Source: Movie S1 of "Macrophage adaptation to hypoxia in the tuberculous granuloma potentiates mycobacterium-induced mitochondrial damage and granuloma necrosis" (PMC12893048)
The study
The authors infect transparent zebrafish larvae with Mycobacterium marinum (Mm), a close relative of the tuberculosis bacterium, and use live imaging to study how macrophages and bacteria interact in tuberculous granulomas.

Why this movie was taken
It follows infected macrophages in a living, anaesthetised larva 2 days after infection, with no mutation or drug mentioned. Macrophages express a caspase-3/7 FRET reporter, mNeonGreen joined to mScarlet-I by a cleavable DEVD linker. With the linker intact, cells show FRET-induced red, displayed as magenta, plus green; if caspase-3/7 cuts it, the FRET signal is lost and green rises. Mm are blue. Single confocal view; coloured arrowheads, added by the authors, mark cells they followed. The printed clock runs from 00:00:00 to 02:27:00 (h:min:s), 50 frames, so about 3 min per frame. Scale bar 20 µm. The infection site and Mm strain are not stated for this movie.

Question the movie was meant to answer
What happens to infected macrophages and their bacteria over time, does the caspase reporter signal change, and how do neighbouring macrophages behave?

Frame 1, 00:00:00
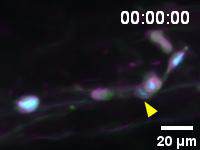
Macrophages, the first cells to engulf *Mycobacterium marinum*, are both its killers and its habitat. They normally take bacteria into phagosomes and acidify them, but mycobacteria can resist this and, through the ESX-1 secretion system known from other work, damage the phagosome and sometimes the host cell. How an infected macrophage dies matters: apoptosis packages bacteria for neighbours to engulf, whereas lytic death releases them. The reporter tests one of these routes, because executioner caspases 3/7 would cut the DEVD linker, abolishing FRET and raising mNeonGreen relative to the FRET signal.

At two days, this is a sparse group of macrophages rather than a compact granuloma. Three cells carry clear Mm signal: a rounded, heavily loaded one lying apart, a spindle-shaped one with a thin process reaching toward its neighbour, and the round cell near the arrowhead, whose bacteria sit inside a rim of reporter. Against that cell lies a fainter Mm-containing body, which could be a second macrophage, a lobe of the same cell or debris. Two others, one oval and one elongated, show little or no Mm. FRET signal persists in the macrophage bodies, so none shows obvious caspase-3/7 activation; the mNeonGreen-rich end of the oval cell is too local to indicate it, and may be an overlapping object or movement between channels.

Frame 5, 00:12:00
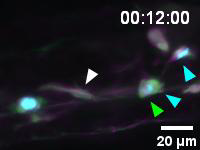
One of what are probably two closely apposed infected macrophages has switched on caspase-3/7. Their FRET signal persists through 9 minutes, when Mm still lie in both the round body and the fainter lobe; by 12, FRET falls by about 30% relative to mNeonGreen and roughly 50 µm² becomes mNeonGreen-rich, as expected when executioner caspases, once triggered, quickly cleave their substrate. The FRET balance is intermediate over the Mm, which overlap of an intact and a dying cell would produce, and the authors now mark a second infected cell at the dying one's side. A single cell with uneven cleavage isn't excluded. The outline stays compact, so this looks like apoptosis beginning rather than lysis; its trigger (ESX-1 damage, TNF or something else) is not shown.

The spindle-shaped macrophage keeps its FRET signal although it also carries Mm; its process toward the pair thins but is still faintly present. The oval macrophage stretches out after 6 minutes, probably to migrate, and another macrophage enters nearby; neither is clearly responding to the death yet. The heavily loaded, isolated macrophage has shown an mNeonGreen-rich rim since 3 minutes, possibly a second activation, but its intense Mm signal obscures its FRET.

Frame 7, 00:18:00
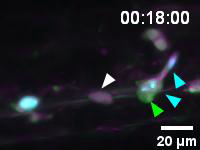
The spindle-shaped infected macrophage has reached the dying cell, probably to begin efferocytosis, the engulfment of apoptotic cells. Its faint process becomes a FRET-positive arm touching the pair by 15 minutes, and by 18 its Mm-bearing body has moved down that arm. At 15 minutes, however, a FRET-positive, Mm-bearing body already sits against the mNeonGreen-rich one while the spindle-shaped cell's own Mm are still about 25 µm away. That body therefore probably belongs to a second infected macrophage that was there from the start, because cleaved reporter should not regain FRET this quickly. The spindle-shaped cell's arm may cover part of it, and overlap in depth hides the boundary.

By 18 minutes the mNeonGreen-rich part covers about 60 µm² and contains little visible Mm. The dying cell may have held few bacteria or already lost them to its neighbour; the movie does not separate these. It stays bounded, arguing against lysis so far. The stretched macrophage advances and rounds into an oval, and the one on the opposite side points a thin process toward the dying cell. "Find-me" signals such as ATP or lipids could guide them, though ordinary patrolling isn't excluded. The isolated, heavily loaded macrophage barely changes.

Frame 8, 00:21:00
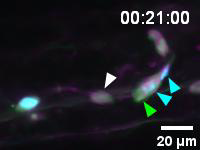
The spindle-shaped infected macrophage keeps drawing itself onto the dying cell and the Mm-bearing macrophage beside it, consistent with a phagocyte settling on an apoptotic target. Its Mm-bearing body slides about 8 µm closer in 3 minutes, shortening the arm and leaving a faint trailing process, as expected if actomyosin contraction pulls the rear toward an anchored front. FRET-positive cytoplasm now spreads over most of the joined, elongated body, and the mNeonGreen-rich part shrinks to about 45 µm² at its far end. The intact cells are probably covering or displacing the dying one rather than the dying one recovering, though overlap in depth remains possible. The Mm at the contact lie in the FRET-positive part with no visible spill, which fits bacteria held by a living macrophage, but not which one.

The macrophage on the opposite side no longer shows its thin process, so directed recruitment of that cell looks less certain than I suggested; the oval one mostly holds position. The uninfected-looking macrophage nearest the trailing process lengthens toward it, perhaps just patrolling.

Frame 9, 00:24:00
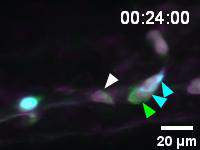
The infected spindle-shaped macrophage has almost finished hauling in its rear, but the dying cell is not enclosed. Its Mm-bearing body moves about 4 µm closer, its long trailing process is reduced to a short tip, and the group becomes a compact wedge, consistent with continued contraction. The mNeonGreen-rich part widens again to about 60 µm², bulging ahead and along one flank. The dying cell may therefore be pushed forward or flattened rather than steadily wrapped, which weakens my covering interpretation, although a tilt in depth could also expose more of it. The two Mm clusters now form a nearly continuous streak within FRET-positive cytoplasm. They could belong to two intact infected macrophages pressed together; bacterial transfer between them, or from the dying cell, is possible but unproven.

The oval macrophage tapers toward the dying cell, and the gap narrows mainly because the dying cell moves; this is weak evidence of recruitment. In the isolated, heavily loaded macrophage, the mNeonGreen-rich edge has switched sides, so I now favour movement between channels over the second caspase activation I suggested.

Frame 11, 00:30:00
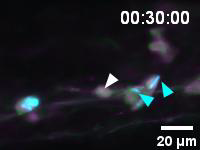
The dying macrophage is coming apart, and the oval macrophage has probably reached its remains. The mNeonGreen-rich region shrinks from about 60 to 15 µm² by 27 minutes, and by 30 only a small mixed-signal body remains, with Mm patches on either side. This fits apoptotic fragmentation or piecemeal uptake; leakage, quenching in an acidic phagosome or loss of focus could also dim the reporter.

The oval macrophage rounds up, and a faint band beside it at 27 minutes becomes a thin bridge to the upper Mm patch by 30. It has probably extended a phagocytic arm, strengthening the case for recruitment, though the bridge could instead come from the corpse or another neighbour. No Mm has reached its cell body.

The spindle-shaped macrophage keeps its own Mm and FRET signal while its cluster separates from the others, which argues against it having engulfed the dying cell whole. The upper patch continues the cluster seen at the contact, so it may lie in the second infected macrophage; the lower patch could be the dying cell's share. The macrophage above becomes lobed, probably exploring.

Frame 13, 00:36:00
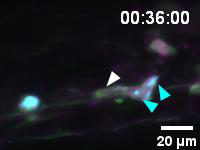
The dying macrophage's remains are being divided among living neighbours. The separate Mm patches draw toward the spindle-shaped macrophage by 33 minutes, and by 36 they sit as a spot and streaks within one triangular, FRET-positive body. Intact reporter around them suggests living cytoplasm. Because the main patch has stayed beside the dying cell throughout, the triangle may be two infected macrophages pressed together, the spindle-shaped one and the one that adjoined the corpse, rather than one cell that has gathered everything. Overlap in depth prevents proof of internalisation.

A compact, mNeonGreen-rich fragment without visible Mm is left outside, probably an apoptotic body carrying cleaved reporter. Apoptosis with piecemeal clearance therefore looks more likely than lysis.

The oval macrophage stretches from a rounded body into a strand about 20 µm long that meets the triangular body, supporting my reading of the bridge as its arm. It may be competing for the corpse, but no clear Mm has entered it. Its mNeonGreen-rich rear tip is too local to indicate caspase activation, and may reflect movement between channels.

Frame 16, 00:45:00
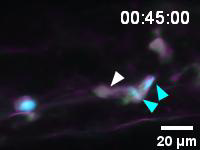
The oval macrophage and two Mm-bearing neighbours now meet over the dead cell's remains, and bacteria could reach the oval one here. The triangular body resolves into a V: one Mm cluster stays in the spindle-shaped macrophage's elongated, FRET-positive arm, while a second, faint at 39 minutes and clear by 42, lies where that arm meets the oval macrophage's strand. The second cluster has kept nearly the same place since about 27 minutes, which fits bacteria held by the infected macrophage that adjoined the corpse; a corpse fragment held between the cells is also possible. Mm signal in the oval macrophage itself is not yet above its earlier level.

The mNeonGreen-rich fragment is no longer separate, and similar signal now borders the underside of the junction, so it may have been drawn in for clearance, not yet visibly degraded. The oval macrophage's rear rounds up while its arm stays engaged, and its reporter balance flips between frames before evening out, supporting channel movement over caspase activation. The macrophage above changes shape without approaching. The isolated, heavily loaded cell stays intact, with FRET signal visible at its rim.

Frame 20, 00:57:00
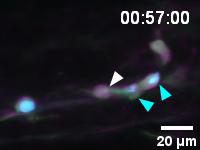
The cells at the junction are being drawn apart, each keeping Mm, so the bacteria remain in the group rather than being cleared. The junctional Mm split into two patches at 48 minutes, gather by 51, stretch out, then form a compact spot where the oval macrophage's strand ends by 57. The infected spindle-shaped macrophage straightens and carries its own cluster to its far end, opening the gap between clusters from about 11 µm at 48 minutes to about 14. Retraction under tension would explain this. A faint streak of Mm signal now runs from the spot into the strand, the first sign that the oval macrophage's arm may contain bacteria, although the spot itself may still lie in the adjoining infected macrophage or in a corpse fragment.

The mNeonGreen-rich fragment is separate again at 48 minutes; by 57 only a faint remnant borders the junction. The strand turns mNeonGreen-rich at 57, perhaps from corpse material or movement between channels. The oval macrophage's body, rounded again after briefly stretching rearward, keeps its FRET signal, so there is no sign of a second caspase activation.

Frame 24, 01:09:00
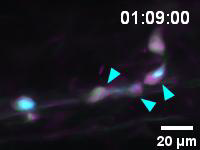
The oval macrophage probably acquires bacteria in this interval. The compact Mm cluster at the junction divides: by 1:03 it has two peaks, and by 1:06 one part has moved roughly 7 µm along the strand toward the oval macrophage while the other stays in a rounded, FRET-positive end. The authors switch the oval macrophage's arrowhead to their infected category at the same time. Transport along a phagocytic arm would explain this, though Mm inside the cell body remain unclear and a corpse fragment being pulled could look similar.

The rounded end lies where the junctional cluster has been since the corpse broke up, and the authors have followed it as a separate infected cell. It is therefore more likely the infected macrophage that adjoined the dying cell than the tip of the oval macrophage's arm. Whether the transferred Mm came from the dead macrophage or from this living neighbour cannot be told.

The infected spindle-shaped macrophage stays joined through 1:06; by 1:09 a gap of roughly 2 µm opens and it draws its cluster about 6 µm away, with a FRET-positive rear, as expected of a living, motile cell. No further caspase activation is evident.

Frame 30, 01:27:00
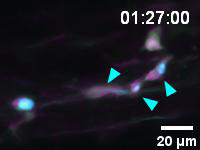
Mm now persist in two separate places beyond the spindle-shaped macrophage's own cluster: the oval macrophage's strand and the rounded body. The rounded body repeatedly changes shape while keeping its FRET signal, as a living infected macrophage would. Its Mm sharpen into a compact spot by 1:18-1:21, dim at 1:24 and sharpen again at 1:27; such quick reversals suggest bacteria moving in and out of focus rather than a single gathering step. A narrow gap separates it from the strand at 1:27. Reporter this intact makes a corpse fragment less likely, since the dying cell had lost much of its FRET.

The oval macrophage stretches out after 1:24 and tapers smoothly into the strand, so the strand is probably its arm; Mm persist there but still aren't clear in its cell body.

The spindle-shaped macrophage stays nearby: its gap closes and reopens, it moves only a few micrometres, and a thin link joins it to the rounded body at 1:21 and 1:27. Brief mNeonGreen-rich fringes do not persist, so there is no convincing second caspase activation.

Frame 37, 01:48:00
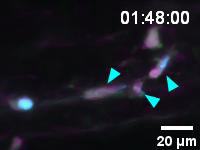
The Mm-bearing macrophages are settling into separate, FRET-positive hosts, so bacteria that met at one corpse now occupy at least three living cells or their arms. The rounded body swells to about 8 µm across by 1:45, with a small Mm spot inside its outline, then becomes smaller and irregular. That activity, its intact reporter and a gap of roughly 4 µm from the oval macrophage's strand by 1:48 favour a separate macrophage over a corpse fragment. Its Mm signal is weak at 1:48, but loss of focus is likelier than killing within 3 minutes.

The infected spindle-shaped macrophage repeatedly stretches toward the rounded body and shortens again, touching it broadly at 1:33 and otherwise joined by a thin thread, perhaps an adhesive tether; no Mm visibly cross it. The oval macrophage retains Mm in its strand, not clearly in its cell body. The macrophage above briefly extends a process toward the spindle-shaped cell's Mm-bearing end at 1:45 and withdraws it, consistent with probing. No persistent FRET loss indicates another caspase activation.

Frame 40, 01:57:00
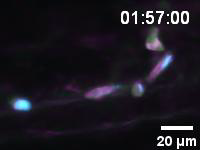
The rounded, Mm-bearing macrophage changes shape without clear caspase-3/7 activation. Between 1:48 and 1:57 it goes from an irregular shape to a smooth sphere roughly 8 µm across, and its FRET signal, strong at 1:51, falls relative to mNeonGreen at 1:57. Rounding with a whole-body shift could mark the start of death, but a similar, smaller dip at 1:39 reversed within minutes, and even now FRET stays about twice as high relative to mNeonGreen as in the part of the first cell that died. Movement between channels or a change in depth is the likelier cause.

Its Mm, weak at 1:48, return as a sharp, bright cluster inside its outline, which supports loss of focus over killing and strengthens the case that the bacteria are internal.

The infected spindle-shaped macrophage stretches a thin tail toward this body at 1:51, then shortens, and the tether is no longer clear. It keeps its FRET signal and its Mm. The oval macrophage begins to shorten its strand, with faint Mm at the tip and intact reporter.

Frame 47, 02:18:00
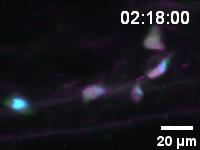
The oval macrophage now carries Mm in the front of its cell body, the best evidence yet that it is infected. It draws its strand in by about 9 µm after 1:57 and becomes compact by 2:18; Mm signal is already clear in its front at 2:00, strongest at 2:09, while its rear stays near background. Retraction has probably carried bacteria inward along the arm, though overlap in depth is still possible.

The rounded body's FRET signal is strong again at 2:00 and then varies between frames without lasting loss. Because cleaved linker cannot re-form, this argues against caspase activation there. Its Mm stay within its changing outline, fitting a living macrophage.

The infected spindle-shaped macrophage shortens, turns triangular, then stretches into a crescent, keeping its Mm and FRET signal. A thin thread links it again to the rounded body, and the macrophage above repeatedly extends a fine process to its Mm-bearing end. This looks like probing, with no visible bacterial transfer.

The isolated, heavily loaded macrophage gains mNeonGreen-rich patches at its rim from 2:12 to 2:18. They could mark early caspase activity, but this cell showed a similar rim at the start and survived.

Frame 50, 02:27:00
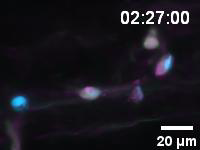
The isolated, heavily loaded macrophage has probably ruptured, leaving its Mm behind. Between 2:18 and 2:21 its FRET signal drops by about 70% and its reporter rim disappears, while the Mm remain as a bright clump about 8-9 µm across; the loss persists through 2:27. The other macrophages keep their reporter and the Mm stay bright, so loss of focus or bleaching is unlikely. Caspase cleavage alone would leave an mNeonGreen-filled cell, so losing both signals points to membrane failure and leakage, that is lytic death, perhaps after the mNeonGreen-rich fringes. A macrophage that crawled away and abandoned its bacteria is less likely within 3 minutes. An elongated cell, probably another macrophage, approaches the clump by 2:27, but whether it is responding is unknown.

Elsewhere Mm stay in living cells. The oval macrophage has clear Mm signal at its front at 2:21 and within its compact outline at 2:27. The rounded body keeps its FRET signal; its Mm spot becomes diffuse, but earlier fading reversed. The spindle-shaped macrophage keeps its Mm and strong FRET, and its link shrinks to a stub. The macrophage above becomes mNeonGreen-rich at 2:24 but is balanced by 2:27, too reversible for cleavage.

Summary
Macrophages engulf *Mycobacterium marinum* (Mm) but can also house it, so the way an infected host dies helps decide whether bacteria are contained or passed on. This movie shows two different ends. In the first, one of what are probably two closely apposed infected macrophages kept its FRET signal through 9 minutes, then became mNeonGreen-rich by 12, consistent with caspase-3/7 activation and apoptosis. Its remains shrank and broke up by about 30 minutes without obvious Mm spill, while most visible Mm lay in FRET-positive cytoplasm beside it. A spindle-shaped infected macrophage drew itself onto the pair by 24 minutes, and an oval macrophage, initially with little or no Mm, extended an arm into the remains by 30-36. The Mm at the junction divided between 57 minutes and 1:06, one part moving along that arm; from 2:00 Mm signal was clear in the front of the oval cell. In the second, the isolated, most heavily loaded macrophage abruptly lost its reporter between 2:18 and 2:21, leaving a clump of Mm, probably by lysis. Neither bacterial survival nor replication was measured.

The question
The movie answers partly. One infected macrophage shows a lasting reporter shift from 12 to 24 minutes, then fragments; the heavily loaded one loses both reporter signals by 2:21, which cleavage alone would not explain; the other infected cells show only reversible flickers. Neighbours contact and appear to divide the corpse (15-57 minutes); recruitment is plausible, but ordinary patrolling isn't excluded. The oval macrophage gaining Mm is likely, comparing 0:00 with 1:06 and 2:00-2:27. Whether those Mm came from the dead cell or from the infected macrophage beside it is not resolved. The rounded body was probably that macrophage, infected from the start. A single confocal view cannot prove internalisation, and one case of each death cannot show how often it happens or its cause. In zebrafish, newly recruited macrophages are known to phagocytose apoptotic infected ones and become new bacterial niches, and necrosis releases mycobacteria (PMC4509513), which fits both halves.

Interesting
First, the most heavily loaded macrophage probably lysed without a clear, lasting caspase signal. I am fairly confident that its reporter was lost, less so of the mechanism, because Mm obscure its FRET and the movie ends 6 minutes later. Lytic and apoptotic death may thus occur side by side in one lesion. A membrane-impermeant dye and a gasdermin or caspase-1 test, followed longer, would distinguish the routes.

Second, an infected cell beside the corpse and an infected spindle-shaped cell both stayed engaged with it, so carrying Mm need not stop a macrophage contacting a dying neighbour. Engagement is fairly certain, engulfment less so. Differently coloured Mm strains, a membrane marker and three-dimensional imaging would test it.

Third, the visible Mm sat mainly in the FRET-positive partner while the mNeonGreen-rich part held little, so the cell that activated caspase-3/7 was not visibly the most loaded. This is weak evidence from single cells. Photoconverting the dying cell before it breaks up would show whose bacteria moved, and tracking many macrophages with measured load would show whether load predicts the type of death.

